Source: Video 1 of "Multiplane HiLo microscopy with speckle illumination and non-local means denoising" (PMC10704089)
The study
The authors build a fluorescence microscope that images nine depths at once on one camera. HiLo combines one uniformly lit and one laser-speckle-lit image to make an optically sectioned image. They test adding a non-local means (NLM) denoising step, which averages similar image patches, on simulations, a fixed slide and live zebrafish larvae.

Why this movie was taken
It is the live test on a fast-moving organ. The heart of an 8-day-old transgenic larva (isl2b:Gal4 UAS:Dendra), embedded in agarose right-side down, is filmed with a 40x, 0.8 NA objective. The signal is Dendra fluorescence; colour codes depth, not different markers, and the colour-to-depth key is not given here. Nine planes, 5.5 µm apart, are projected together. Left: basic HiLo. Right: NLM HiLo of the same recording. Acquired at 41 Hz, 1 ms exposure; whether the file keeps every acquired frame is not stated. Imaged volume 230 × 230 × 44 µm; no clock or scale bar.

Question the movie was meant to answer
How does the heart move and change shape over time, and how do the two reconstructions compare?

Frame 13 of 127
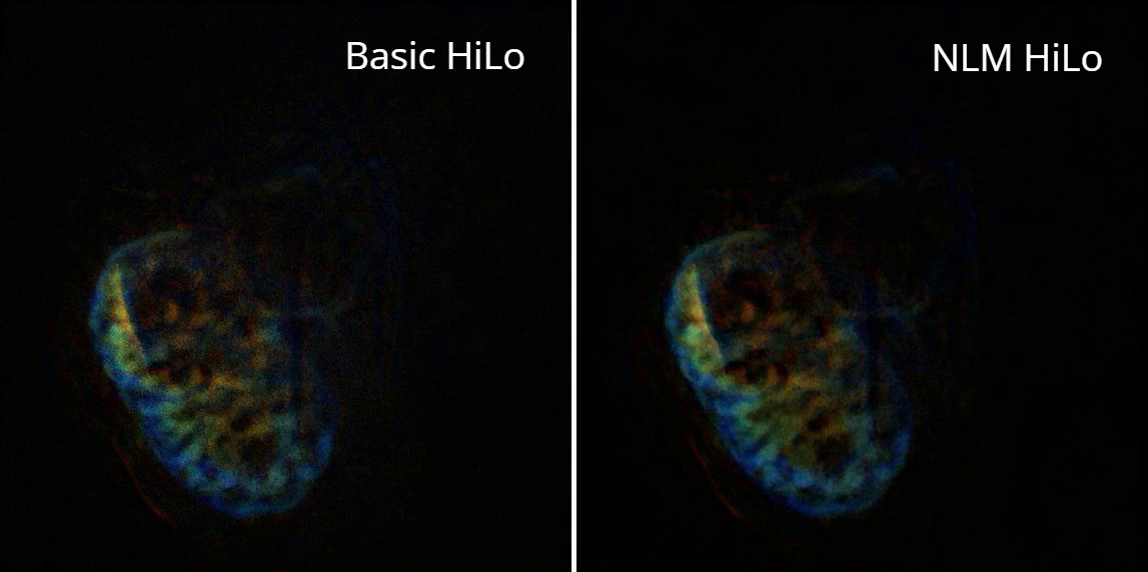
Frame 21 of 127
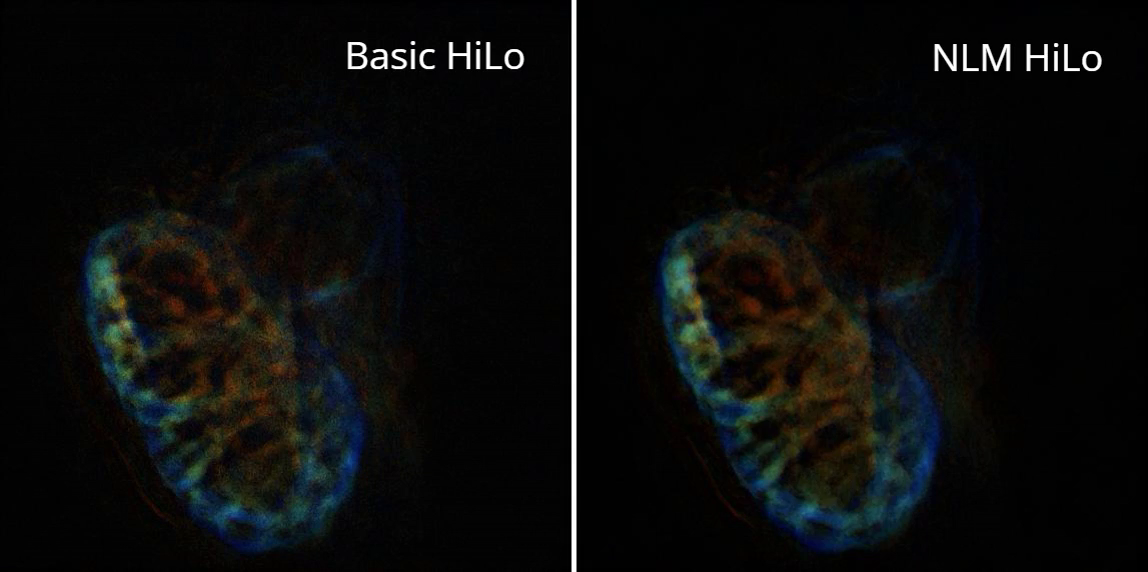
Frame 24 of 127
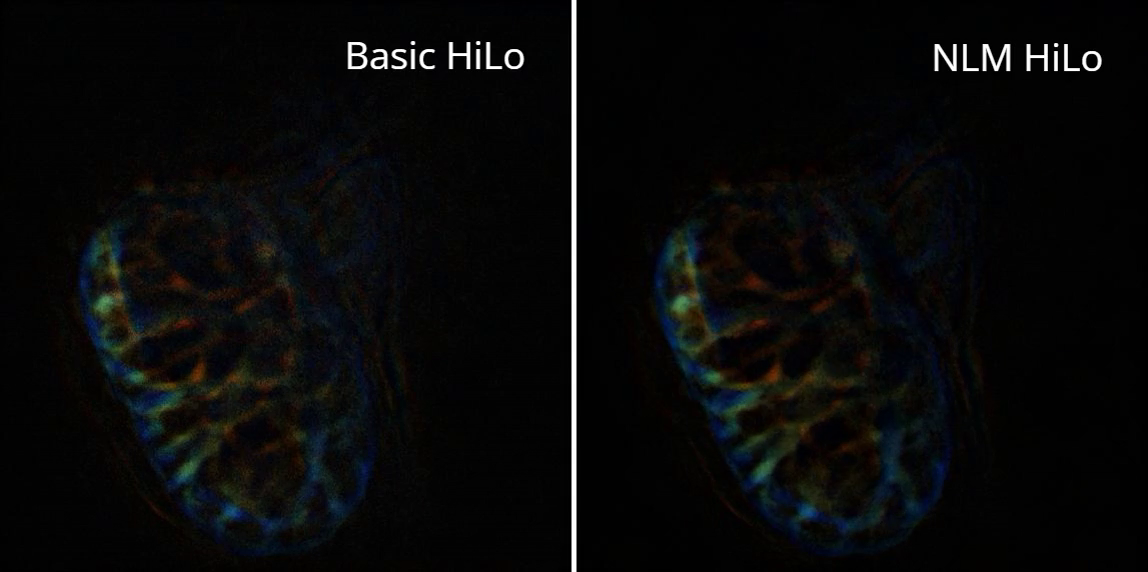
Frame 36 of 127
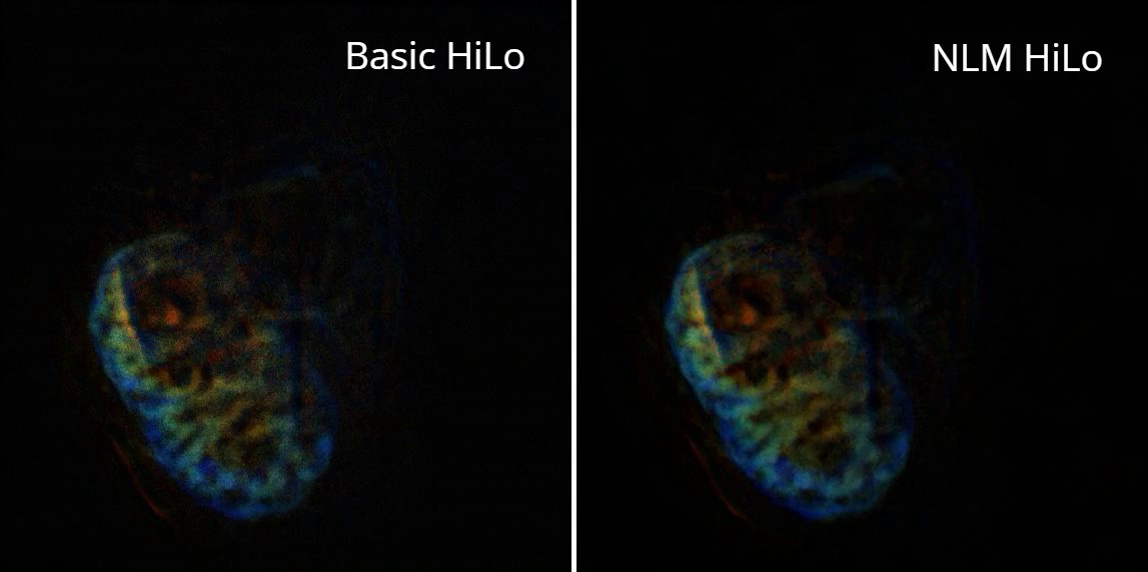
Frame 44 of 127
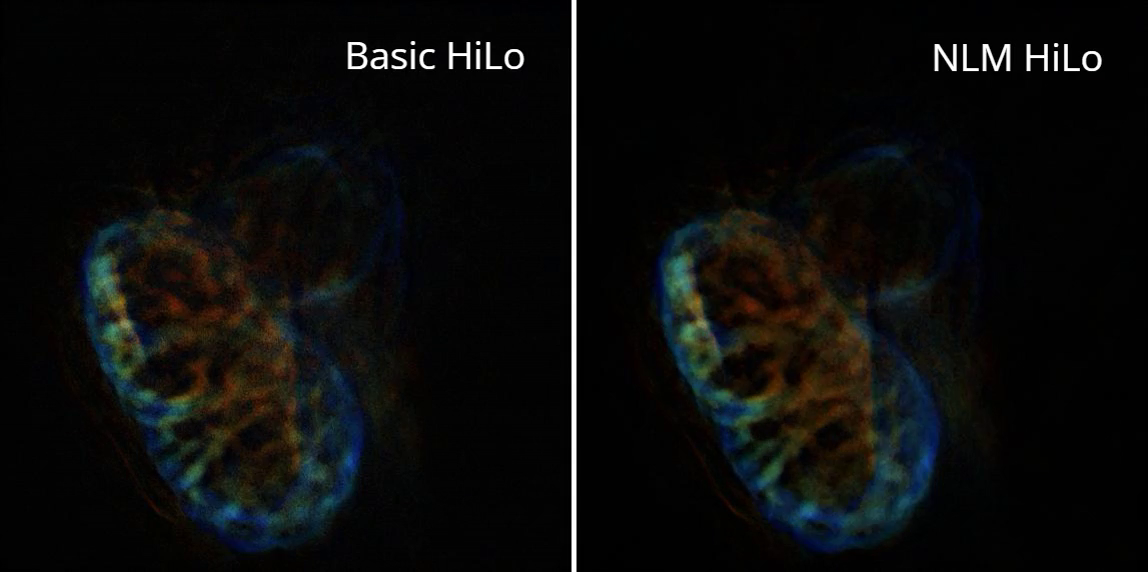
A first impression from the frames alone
Compact ventricle slides toward its apex after shortening has ended, before refilling. Seen: once the ventricle reaches minimum length, the apex moves outward while the upper end keeps sinking and length barely changes, for about four frames (about 0.1 s if every frame was kept). It recurs in each beat and reverses before rapid filling. Established: contraction or relaxation should change length, so an equal shift of both ends is transport of the chamber. Inference: the refilling atrium may push the base, pericardial or arterial attachments may recoil, or ejected blood may stretch the bulbus and displace the ventricle. Tracking only the apex would wrongly call this early apical relaxation, and tracking only the base would call it late contraction.

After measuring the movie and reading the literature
Zebrafish ventricle slides apexward as shortening ends
In all five complete beats filmed in one larval zebrafish, the whole ventricle drifts about 9 micrometres toward its tip in a tenth of a second around its shortest point, because its upper end is still descending after the tip has already turned back.

The first reader noticed that the ventricle, once short, seems to slide toward its apex. The displacement is real in all five complete beats of this one fish; the claim of a four-frame rigid slide after shortening is too strong.

The beat repeats every 23 frames, which at 41 Hz gives the paper's 1.8 Hz. Over four intervals around minimum length the upper end moves 9.5 um and the apex 8.4 um in the same direction, while the 122 um chamber changes by about 1 um. The apex turns 5-6 frames before the upper end in 5 of 5 beats. The basic and denoised panels agree, and a stationary streak beside the heart stays within 0.16 um, so drift and denoising are not the cause.

Optical flow separated transport from strain. Every zone from upper end to apex moves apexward for five or six consecutive intervals in 5 of 5 beats, but the zones share one velocity in only one interval, phase 13 to 14. There, three depth colours agree at about 2.4 um per frame. Before it the axis is still shortening and after it lengthening, and the chamber narrows slightly until phase 16. So translation overlaps the end of contraction and the start of lengthening. The paper's own diameter trace, on another line, has a sharp minimum, which also speaks against a true plateau.

The cause is untested. The likeliest description is late-systolic descent of the upper end and AV junction with atrial enlargement: the dark atrial region grows between the apex turn and the upper-end turn in 5 of 5 beats. Against the atrium as simple driver, it goes on growing 1-3 frames after the upper end has reversed in 5 of 5 beats, and part of its floor moves early. Apex-first contraction, reported in younger larvae, may add to the lag. Bulbus and pericardium could not be identified, and tilt is unlikely but needs the z-stack.

The source paper plots the effect without discussing it: in Fig. 5c the lower wall turns about 0.13 s before the upper, and Fig. 5d subtracts the shared motion away. The nearest known result is human: the AV plane continues to descend after heart volume has reached its minimum, attributed to blood inertia; modelling shows the pericardium redirects motion to the AV plane. I found no fish paper naming this displacement. It is a modest fish example of familiar AV-plane mechanics and a caution for single-wall tracking, not a new behaviour.

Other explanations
1) Regional lengthening and shortening that cancel. For: outside the single interval 13->14 real axial gradients exist, so most of the 4-frame constant length is shortening followed by lengthening around a moving chamber. Against: at 13->14 seven zones share one velocity in 5 of 5 beats. About 10% as the sole account.
2) Apex-first contraction with relaxation timed differently along the chamber. For: reported at 3-5 dpf (PMC8284633), and the apex turns first in 5 of 5 beats. Against: a strain sequence alone does not give equal velocity everywhere. About 20%, and may add to the lag.
3) Tilt or out-of-plane rotation. Against: three depth colours agree, and in-plane rotation is <1 degree/frame during the slide. Colour is only an approximate depth split; needs the z-stack. About 8%.
4) Bulbus filling, pericardial constraint or arterial recoil. Untested: none of these structures was identifiable, also not in the still planes of Fig. 5a. About 20% as the dominant cause.
5) Stage drift, dropped frames or HiLo/NLM artefact. Against: still streak, regular period, same result in basic HiLo. Under 3%.

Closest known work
Nearest: PMC7380006 (opened), human MRI: total heart volume is smallest before end systole and the AV plane reaches its most apical position after that; blood inertia is proposed. Same: late-systolic AV-plane descent with atrial filling. Differs: human, volumes. What is left as new: the timing and size of the shared displacement of both ends in one 8-dpf zebrafish, which the source paper already plots.
PMC8284633 (opened): zebrafish 3-5 dpf; large displacement near apex and AV canal, contraction from the apex, relaxation toward the atrium. Same: apex-early sequence. Differs: no separation of translation from strain in the passages read.
PMC9203006 (opened): 3-dpf zebrafish flow model separating wall translation from deformation for trabecular spaces. Differs: no timing of chamber translation in the passages read.
PMC7677892 (opened): human heart model; pericardium increases AV-plane displacement and limits apex motion.
PMC3751897 (opened): fetal AV-piston phases, with a post-ejection phase before rapid filling.
PMC10283270, PMC13312083 (opened): zebrafish cell tracking; no such displacement in the passages read.
PMC2291041 (opened): keyword search found no match; its abstract describes tracking a small region of the ventricle wall.

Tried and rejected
Threshold masks for area fragmented where the atrium overlaps; not used. Transverse-width profiles hit the line limit at many phases; only flow is cited for narrowing. Hue by thirds changed gradually and gave no decisive tilt signal. The atrial left edge saturated at the box edge from phase 13; its stopping time was not used. Per-beat flow cut the near-rigid period from four frames to one interval, and per-beat atrial dark area moved its peak to phases 16-18, later than the beat-median value of 16. No bulbus identified. Searches found no fish paper naming this motion, but cover titles and abstracts only.

